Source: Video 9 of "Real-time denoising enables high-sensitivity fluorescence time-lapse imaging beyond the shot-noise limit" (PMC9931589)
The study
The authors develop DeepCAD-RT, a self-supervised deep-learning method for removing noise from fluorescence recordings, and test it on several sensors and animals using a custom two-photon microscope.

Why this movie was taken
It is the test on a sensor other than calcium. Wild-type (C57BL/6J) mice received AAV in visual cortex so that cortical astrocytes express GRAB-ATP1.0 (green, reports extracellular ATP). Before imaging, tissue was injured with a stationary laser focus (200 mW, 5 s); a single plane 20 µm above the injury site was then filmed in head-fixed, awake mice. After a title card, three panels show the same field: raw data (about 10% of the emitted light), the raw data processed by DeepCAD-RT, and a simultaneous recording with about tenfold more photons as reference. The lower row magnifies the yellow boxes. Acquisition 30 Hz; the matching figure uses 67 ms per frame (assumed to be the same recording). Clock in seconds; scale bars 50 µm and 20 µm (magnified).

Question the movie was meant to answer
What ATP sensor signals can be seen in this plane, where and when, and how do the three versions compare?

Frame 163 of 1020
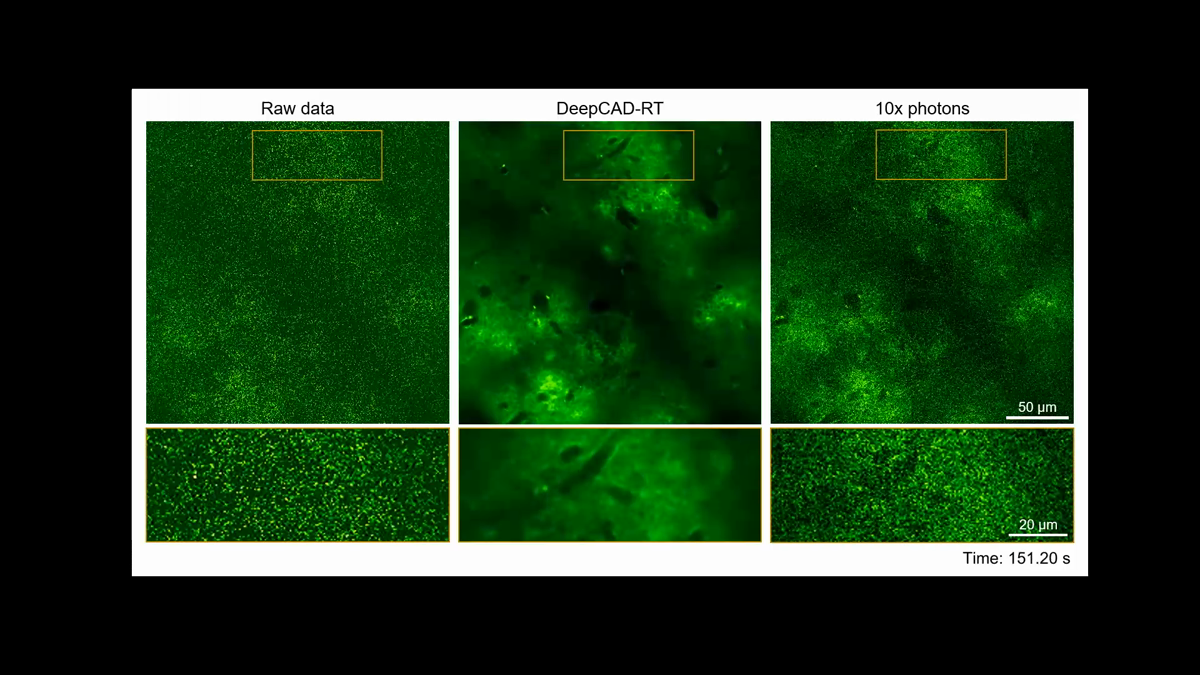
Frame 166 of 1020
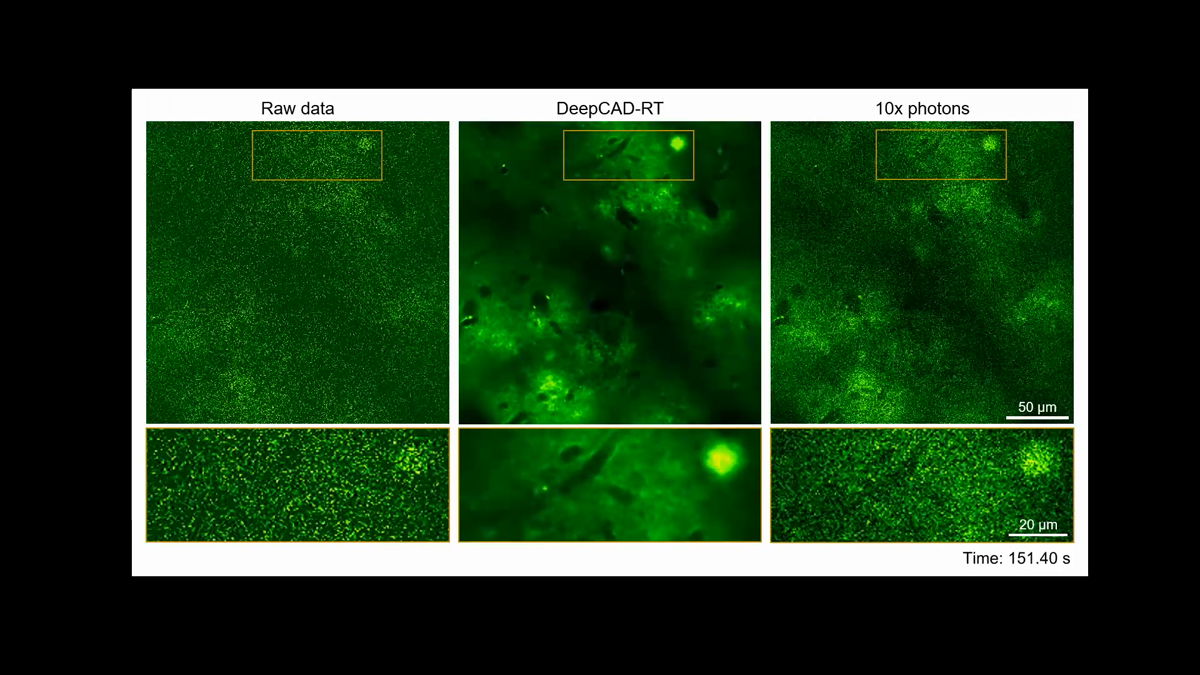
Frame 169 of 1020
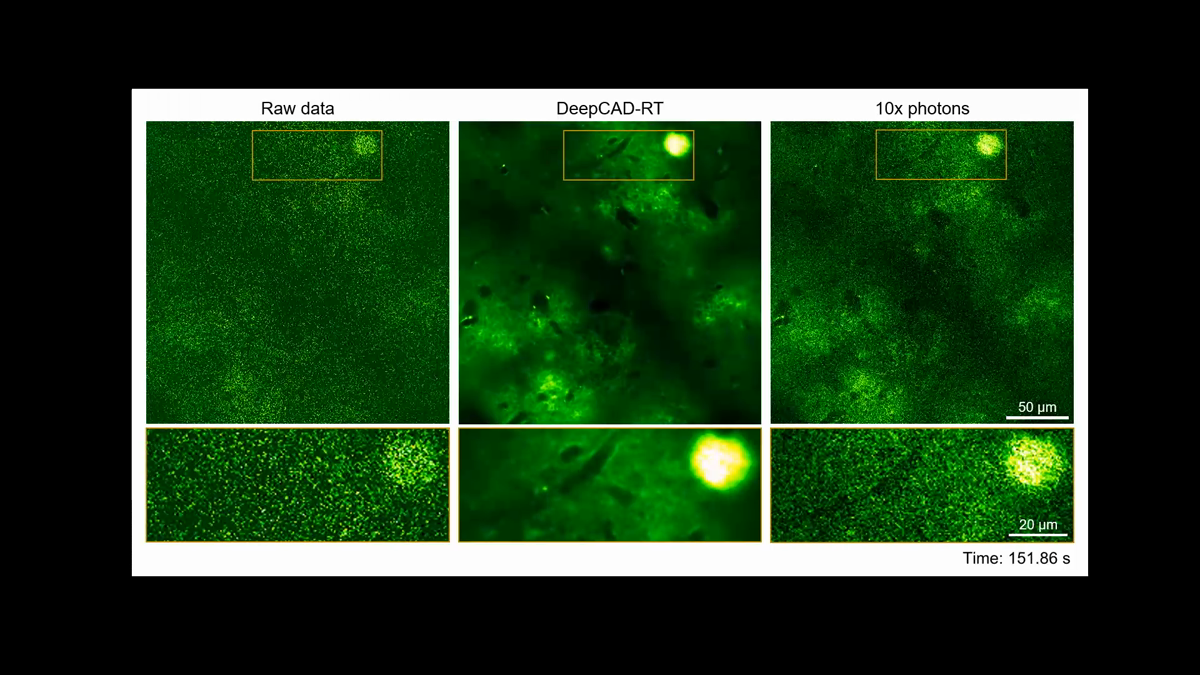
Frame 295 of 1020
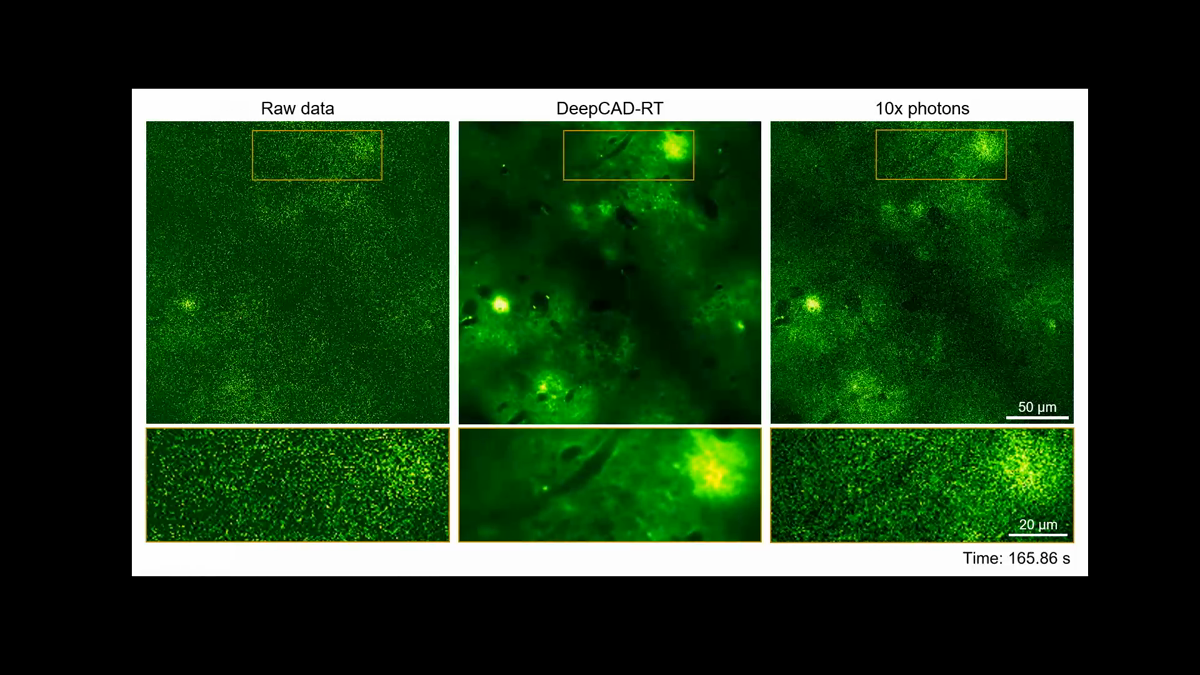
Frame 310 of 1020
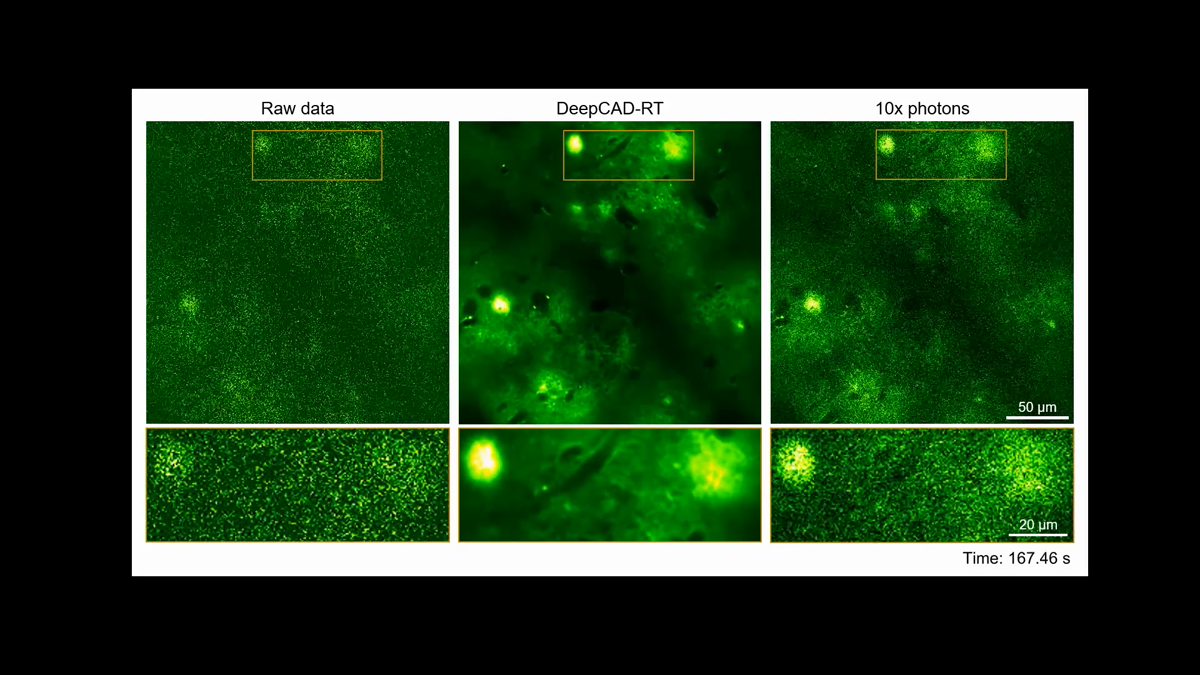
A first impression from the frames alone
One fixed point releases ATP at least three times, and its mode changes from burst to long plateau. Seen: the patch centre stays in the same place, within a few micrometres, for the rises at about 151, 158 and 180.6 s. The first event fills in about half a second and halves over about 5 s. The third rises over seconds, stays bright for about 40 s and ends by about 242 s. The edge site shows the same switch, with a flash of about 1 s at 159 s and a release of more than 10 s from 175 s. Known: a single cell rupture should discharge once. Inference: a persistent, regulated structure can open briefly or for a long time, for example an astrocyte hemichannel cluster, a leaking and resealing process, or a microglia-astrocyte contact. As I recall, later GRAB-ATP work described local injury-evoked events released by astrocytes, so scattered events alone are not new. Mode switching at one fixed point is the less explained part.

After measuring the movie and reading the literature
One brain spot repeatedly releases ATP after injury
In one recording from an injured mouse brain, one small spot lit up with ATP in two quick bursts and then for about 45 seconds, all starting within about 1 to 2 micrometres, but it is the only fully visible spot that changed from short to long release, and neighbouring spots added to the long phase.

What could not be tested comes first: which cell releases the ATP, through what, and at which depth. One plane and one sensor do not answer that, so hemichannels, resealing and microglial contact remain ideas.

What is seen is a patch in the inset that brightens in half a second at 151.4 s and halves in about 4 s, brightens again at 157.9 s and halves in about 6-7 s, and then rises over seconds from 180.3 s and stays above half height for about 45 s. The low-photon and high-photon detectors agree, so this is not the denoiser; clipping and lateral drift are excluded. The events overlap: neither later rise starts from baseline.

Do they come from one point? Their onset centres lie within about 1-2 um. The fitted centre moves by up to 1.3 um even within single events, so this offset neither proves nor excludes one point. The early events fill smooth discs, the third a smaller lobed patch, which leaves room for sources at different depths. The plateau is not from one point throughout: a clear re-rise at 220 s lies about 4 um from the core and outside a fixed-shape null; another at 195 s, on the opposite side, is weak in the raw channel. This partly meets the first reader's own refutation test.

How general is it? The switch is seen at one fully visible site. The edge site resembles it but is cut by the frame, and its two onsets are about 3 um apart. A third recurring site fires two bursts and never a plateau. Recurrence exceeds jittered positions (3 pairs of 28 onsets within 3.2 um, p=0.007), but the result is small and, without the edge site, vanishes at 2.4 um (p=0.18). In Video 10 one area lights up repeatedly, judged by eye.

The paper does not discuss recurrence or duration; its annotation gives each event one time. Yet Fig. 4e,f plots repeated and long episodes at fixed positions, and Fig. 5d overlapping events. This site lies above the crop of Fig. 4. The nearest work that I could read about, through a review, reports local 10-um events after LPS and spontaneous events of diverse time course; I could not open those primary papers.

My reading, about 55%: one recurring microdomain with a core source whose release changes from brief to sustained, joined late by a neighbour. Distinct neighbouring sources taking turns, 40%. Since that split is nearly even, and depth and literature are open, I give the novel reading 0.3. Fast volumetric imaging with a calcium or membrane-integrity marker would decide.

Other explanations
1. Several distinct sources a few um apart, in x-y or depth, discharging in turn, so no source changes mode: 40%. For: R5 clearly and R4 weakly off-centre; smooth discs (possibly out-of-plane source) versus lobed E3. Against: E1-E3 onsets agree at about the achievable accuracy. This cannot be separated from the core-source reading without depth.
2. Within either reading, successive lysis of damaged processes rather than regulated opening: not distinguishable here. For: injury; lysis gives bursts (red cells decay over about 18 s in vitro). Against one single lysis only: three rises and a 45 s hold.
3. Regulated channel or microglial contact: untested, no label or drug.
4. Sensor, display, denoiser or lateral-motion artefact: 5%. Raw and 10x agree; axial shift could modulate the plateau slightly.
5. Field-wide trigger of E3: rises at (187,54) and (135,281) are coincident within 0.3 s, but 3 coincident onsets among 28 occur by chance with p=0.12, so not shown.

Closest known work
Nearest that I opened in passages: PMC10830686 (review). It says Wu et al. 2022 saw localized GRAB-ATP events, about 10 um, in mouse cortex after LPS, and Hatashita et al. 2023 saw spatiotemporally diverse spontaneous ATP events near astrocytes, mostly calcium-independent, with drugs pointing to exocytosis and VRAC. Same: sensor, size, locality, diverse events, several mechanisms. Left as possibly new: the time course changing at one location within 30 s, after laser injury. I could not open either primary paper, so I cannot say they lack it.
PMC9931589 (source, opened): same recording; plots recurrence, does not describe it.
PMC11774906 (passages): cultured mammary cells show interchangeable, sometimes coexisting sharp and diffuse ATP release; differs in cell type, scale and time (hours, by drug).
PMC8307140 (passages): lytic single bursts.
PMC7398694 (passages): cortical extracellular ATP as a propagating wave after electrical stimulation.
From memory only: injury-related 'Inflares' ATP flashes; two searches did not find that work.

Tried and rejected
Clipped display making a false plateau: rejected. Denoiser-made persistence: rejected, raw and 10x agree. Lateral drift: rejected. Slow sensor off-kinetics alone: rejected. Burst-then-plateau as a rule: rejected, (126,102) fires two similar bursts 16.5 s apart. My own first reading, that the 2 um E1-E3 offset shows separate points: withdrawn after finding 0.1-1.3 um shifts within single events. My claim that R4 and R5 are equally sound: withdrawn, R4 is weak. Field-wide trigger at 180 s: not shown (p=0.12). A first detector threshold of 8 sd gave as many negative as positive peaks (173 vs 156); only stronger, hand-listed onsets were used. Gaussian centre of cl1 is contaminated by its neighbour (9.4 um peak-to-late shift, not used). Intensities pass a nonlinear colour map; no true dF/F.

